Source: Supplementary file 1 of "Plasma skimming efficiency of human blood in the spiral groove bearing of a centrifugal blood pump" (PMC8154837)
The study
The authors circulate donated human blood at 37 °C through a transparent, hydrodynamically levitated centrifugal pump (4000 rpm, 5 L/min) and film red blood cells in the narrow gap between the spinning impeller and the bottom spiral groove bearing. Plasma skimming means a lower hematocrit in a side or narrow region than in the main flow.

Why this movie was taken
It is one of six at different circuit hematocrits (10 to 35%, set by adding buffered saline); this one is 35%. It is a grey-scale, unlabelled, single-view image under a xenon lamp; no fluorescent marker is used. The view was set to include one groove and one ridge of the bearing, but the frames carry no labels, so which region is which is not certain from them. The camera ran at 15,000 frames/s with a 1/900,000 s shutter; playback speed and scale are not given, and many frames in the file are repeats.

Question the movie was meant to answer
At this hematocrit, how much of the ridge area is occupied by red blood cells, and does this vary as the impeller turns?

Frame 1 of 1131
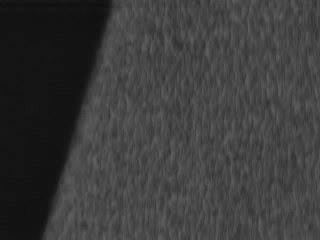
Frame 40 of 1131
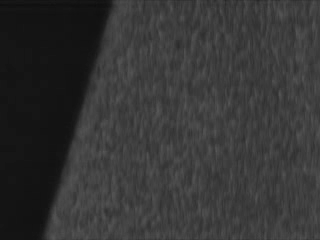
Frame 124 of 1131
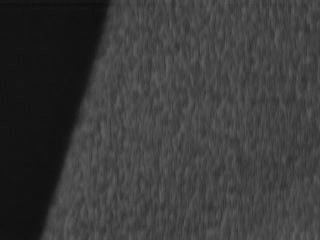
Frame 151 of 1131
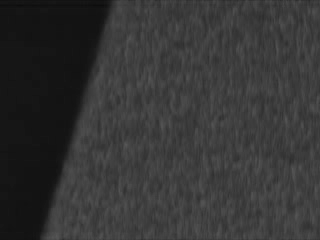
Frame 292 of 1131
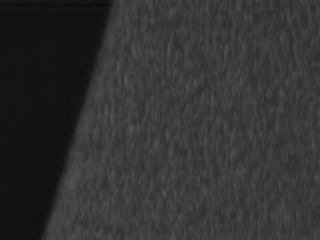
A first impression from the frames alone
Six swings in cell-layer brightness per turn, with a slower once-per-turn envelope. Seen in frames: the film is bright near frames 1, 65, 129, 323 and 387, about 64 file frames apart. Frames 194 and 258 fall on the same rhythm but are weaker. The deepest dimming comes once per 376-frame turn, near 230, 604 and 980. Inference: a rigid tilt or wobble of a flat impeller should give mainly one swing per turn, so the tilt explanation in the notes fits the envelope but not the six-fold part. A six-fold feature on the impeller (vanes, magnets or surface waviness) or its pressure pulses could modulate the gap, or the blood entering it, about 400 times per second. The 10% movie, as described in the notes, shows cell coverage following the same angles. The ridge may therefore fill and drain several times per turn.

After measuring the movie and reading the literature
Pump film cell content swings six times per turn
In one levitated blood pump with a six-vane impeller, the bearing film brightens six times in every turn in all six movies, and in the most dilute movie, where single cells can be counted, each brightening is matched by a drop in red blood cells.

What is untested comes first: there is no cell-free film, second speed, second vane number or gap record, so the cause of this rhythm is inferred. The movies also seem to show one pump at one spot, three turns each.

The pump's impeller rides on a blood film tens of micrometres thick, and the paper asks how well red cells are kept out of its narrowest part, the ridge. The first reader saw about six brightenings per turn on a once-per-turn change. The pixels confirm this. At 35% hematocrit the one- and six-per-turn components are nearly equal, 5.9 and 5.8% of mean brightness, with six unequal peaks 50-65 degrees apart. The groove in the same frames varies by about 1%. All five other movies share the waveform, with correlations 0.92-0.99 after one time shift each, and the swing shrinks as blood is diluted.

Is it cells or light? Only the 10% movie can say clearly, because single cells are countable there. At the six angles fixed by the 35% brightness peaks, the count is lower than on either side in 18 of 18 cases, and the clear background is almost constant at six per turn (0.27%). The dips are unequal, from almost empty to about one quarter lower, and other harmonics are present. At 15% an independent count fails because cells crowd. Cell modulation is thus seen at 10% and likely, not shown, above it. Near-empty windows suggest cell concentration changes and not film depth alone.

At 10% the groove side of the ridge fills and empties first (12 of 12 and 10 of 12 turn-windows, chosen by eye). I had favoured inflow from the groove, but a new check found the background lags in the same direction. A slanted feature on the impeller is as good an explanation.

Why six? Methods give the impeller six vanes. A flat tilted disc is unlikely, because the third harmonic is almost absent. Vane pressure, an uneven underside, or magnets remain open.

All five source figures were viewed. Fig. 3 plots occupancy by angle with several dips, and the text notes the variation, then averages it. It names no six-fold rhythm and no vane link. My threshold occupancy does not reproduce Fig. 3 in detail. Blade-order signals are ordinary in pumps, and groove-to-ridge cell transport is discussed; key earlier papers were unavailable. I judge it real and a modest new case of a known kind.

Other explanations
Rigid tilt of a flat impeller alone (0.05): for, k1 equals k6. Against, k3 0.47% with k6 5.8%; a distorted once-per-turn swing should not skip k3 (inference).

Optical pattern or vane shadow alone (0.05): for, soft bands cross the field (frame 91 of the 10% movie), no cell-free film. Against, 10% background k6 0.27%, cell dips 18 of 18.

Film depth only, constant hematocrit (0.12 at 10%; open at 35%): for, brightness alone cannot tell. Against, 0-3 cells detected in the emptiest windows against about 35-50 outside.

Six-fold magnets or machining instead of vanes (0.25): not excluded; no magnet count found.

Slanted impeller-fixed feature, not groove-fed inflow, as cause of the edge-first lag (0.5): for, the 10% background level itself lags in the same direction (x 1.36 +/- 0.09, y 0.60 +/- 0.09 deg/100 px), although cells leak into that measure. Against, cell lag is larger (x 2.05, y 1.11) and brightness x lag falls from 2.17 to 0.78 with hematocrit. The finer-scale background test failed to resolve it (k13-60, r2 0.24).

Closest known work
Nearest: PMC8154837 (source, opened): same data; angle-dependent occupancy plotted. Left as new: the six-fold order, its phase agreement across six hematocrits, the brightness rhythm at 35%, and the edge-first lag.
PMC11345322 (opened; figures not viewable): ridge plasma skimming in a related pump; occupancy over 100 ms and flow direction over 20 frames of one turn; Couette flow carries cells from groove to ridge. No vane-order analysis in the text read.
PMC12960318 (opened at matching passages): rotor moment and pressure head of another pump have modes at blade-passing orders, and tilt adds a once-per-turn mode. No bearing film or cells.
PMC6589295 (opened at matching passages): spiral groove bearing force under pulsatile flow; no vane order or cells.
PMC10023960: search result only. Murashige 2016 and Jiang 2022 (cited) were not found in the searchable set and are unread; they may hold angle-resolved data.

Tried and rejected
Lamp flicker (groove nearly flat). Duplicates. Single-tilt distortion (k3 near zero). Background alone (k6 0.27% at 10%).
Measures that failed or went against: LoG count at 15%; dark-spot count at 20% k6 0.23% and reversed at 25-35%, where spots merge; texture contrast changes sign with hematocrit; highest LoG threshold finds 0.2 cells per frame; background lag runs the same way as cell lag, weakening groove-fed inflow; fine-scale background lag unresolved; threshold occupancy does not reproduce Fig. 3 in detail. Circular-shift comparisons are not a strong p-value, since any six-fold signal also fits near 60-degree shifts.

